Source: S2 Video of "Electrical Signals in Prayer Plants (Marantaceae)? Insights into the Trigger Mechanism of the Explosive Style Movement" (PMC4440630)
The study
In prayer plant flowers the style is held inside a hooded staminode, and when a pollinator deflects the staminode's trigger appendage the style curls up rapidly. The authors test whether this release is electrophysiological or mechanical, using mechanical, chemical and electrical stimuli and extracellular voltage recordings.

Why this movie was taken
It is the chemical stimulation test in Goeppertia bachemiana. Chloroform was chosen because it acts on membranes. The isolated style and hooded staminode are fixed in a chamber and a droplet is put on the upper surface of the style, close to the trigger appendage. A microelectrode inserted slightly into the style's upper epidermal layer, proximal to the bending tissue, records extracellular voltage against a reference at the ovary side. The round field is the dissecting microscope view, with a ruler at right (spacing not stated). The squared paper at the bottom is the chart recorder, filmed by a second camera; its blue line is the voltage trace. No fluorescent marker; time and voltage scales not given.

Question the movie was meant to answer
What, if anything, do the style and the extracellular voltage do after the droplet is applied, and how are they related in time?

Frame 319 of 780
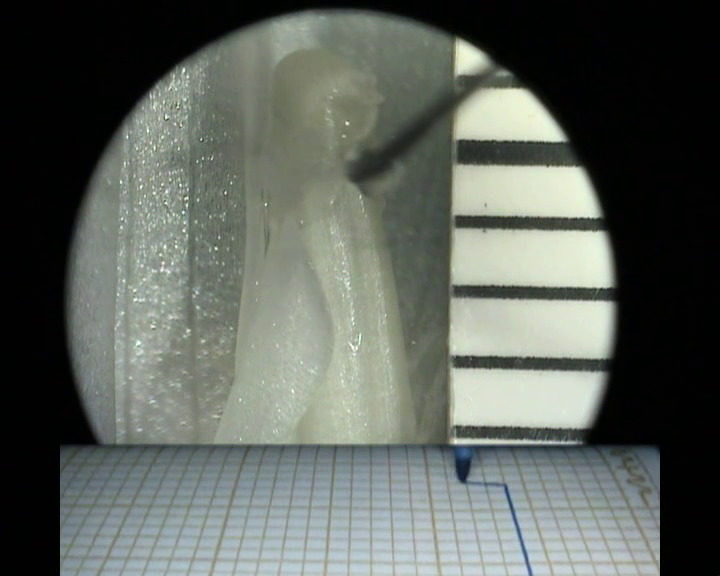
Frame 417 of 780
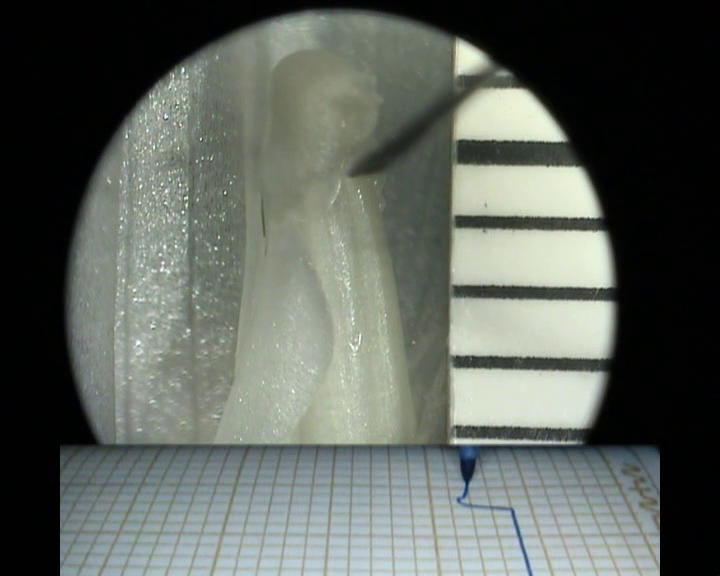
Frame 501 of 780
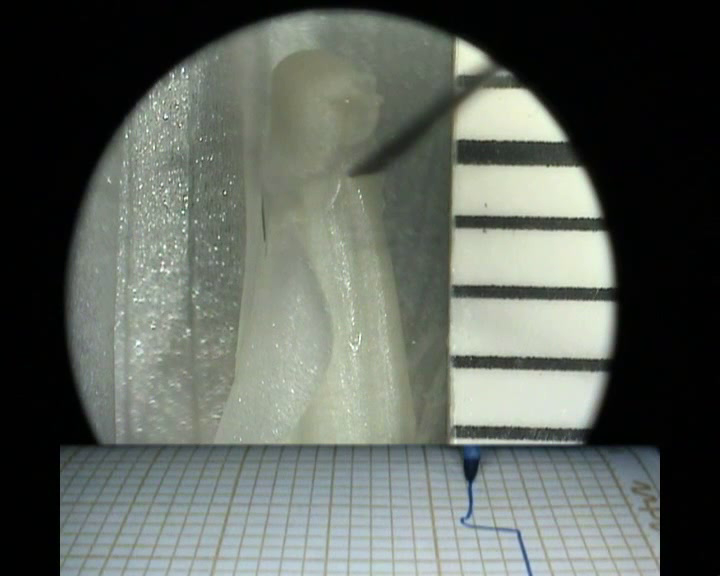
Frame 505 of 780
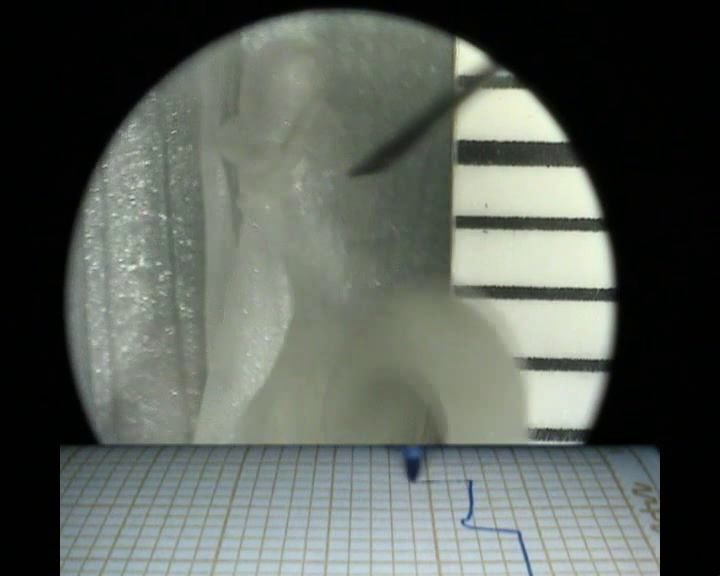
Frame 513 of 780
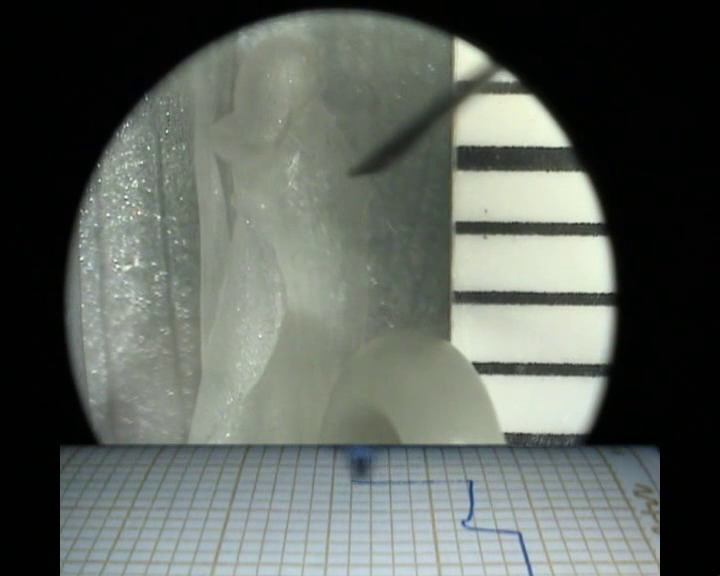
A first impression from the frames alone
A full voltage deflection comes and partly recovers while the style stays armed. The frames show the pen leaving baseline at about 301-303, soon after the droplet spreads (289-293). It reaches about two and a half chart units at 335-347 and recovers about a third by 501, while the shaft stays straight with no visible bending. Chloroform is known to disorder membranes, so the tissue probably depolarised. A large extracellular change is therefore not sufficient for immediate release. This is the strongest evidence here separating electrical response from movement. A wetting effect at the electrode, hidden behind the chart inset, is not excluded.

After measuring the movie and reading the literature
Chloroform shifts voltage before the flower springs
In one filmed prayer-plant flower, a chloroform drop shifts the recorded voltage and the shift partly fades while the style stays cocked; the authors already describe and plot this as a "pre-peak".

Prayer-plant flowers hold a cocked style inside a hood. The movie asks whether a membrane-active solvent moves the voltage, the style, or both, and in what order.

What cannot be settled comes first. There is no inert-droplet, dead-tissue or intracellular recording here, and 0 of 4 other movies pair a droplet with a voltage trace. The cause of the shift is therefore untested, and everything below rests on one flower.

The observation is correct in that flower. The pen stays within 0.7 px of baseline up to frame 299, including while a chloroform bead swells on the needle. The bead collapses over hood and style at 291-293. The pen leaves baseline at 301-303, reaches a trough 49.8 px away, about 2.7 chart divisions, at 341-347, and recovers 31% by 501. The visible shaft and head stay in place to about 0.13 px; registration jumps by tens of pixels at release, between 503 and 505. At release the pen makes a second excursion of 118 px in the same direction, so the early shift is about two fifths of it and not a "full" response.

The interpretation is partly supported. A sizeable shift came and was fading without movement, so it was not sufficient for immediate release here. The limits are real: it was smaller than the release response, and the electrode lies outside the bending tissue. "The tissue depolarised" is inference. The paper calls the usual response apoplastic hyperpolarisation, which can accompany cell depolarisation. An electrode or handling contribution stays open: in S4 the pen shifts slightly when the glass tube moves, without release. S1, one mechanical release, has no pre-peak.

I also checked whether the stepped fall follows a second, smaller bead that swells and vanishes between about 303 and 323. It does not: step size is unrelated to bead change (13 steps, r = 0.26), and steps occur elsewhere with no bead. Pen or video effects suffice.

The finding is in the source paper. The Results call it a "pre-peak", cite this movie, give delayed cases as 13 of 37 in this species, and plot it in Fig 5C with its own arrow and partial decline. The Discussion concludes that this electrical effect does not release the style, and that liquid entering the hood does so mechanically. In the Venus flytrap, by contrast, liquid ether is reported to evoke action potentials and closure. Nothing biological is left as new; an inert droplet of equal volume would still be the useful control.

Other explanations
1. Junction, contact or handling artefact. For: solvent film near a recording circuit that runs through tap water and tissue (Fig 3); S4 pen shifts about 3.5 px when the glass tube moves at 573-577 with no release. Against: flat pen while the first bead swelled; step sizes do not track the second bead. Untested with an inert droplet. 0.35 as main cause.
2. Slow depolarisation reaching a threshold. For: release follows, once. Against: voltage is recovering when release comes; the paper reports no release with small droplets or electrical pulses. 0.07.
3. Small hidden movement of the style inside the hood. Against: visible shaft and head stable. Not excluded for hidden parts. 0.1.
4. Editing or synchronisation. Camera alignment may be off by a few frames (in S1 the pen blurs at 117, clear style motion at 119), but the chart paper itself carries two separate events. 0.02.

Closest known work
PMC4440630 (opened): the source; same movie, event and conclusion. Left as new: nothing biological; only the measured ratio (42%), recovery (31%) and stillness limit for this flower.
PMC6309734 (opened at keyword passages): later histology by the same group, cites the 2015 work for mechanical release; no voltage data in the passages read.
PMC8857258 (opened at keyword passages): Venus flytrap; cites that ether atmosphere suppresses action potentials and closing while liquid ether evokes action potentials and closure. Same: a liquid anaesthetic evokes an electrical response. Differs: there movement follows.
PMC8748941 (not opened; abstract): chloroform vapour reduces electrical activity in a fungus; no movement.

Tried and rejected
Staircase follows the second bead: tested and not supported. Style creep before release: none above about 0.13 px; edge-gradient tracking hopped between edges at rows 300 and 350 and was not used. Voltage change during first-bead growth: none above 0.7 px. Repeated frames: no identical chart frames; near-identical scope frames listed only from 659 on, after release (first 20 listed). Paper-feed speed by correlation was inconsistent on the repeating grid and not used as a clock. The S1 automatic pen tracker failed and was replaced by viewing frames. Seven literature searches gave no closer case than the source.

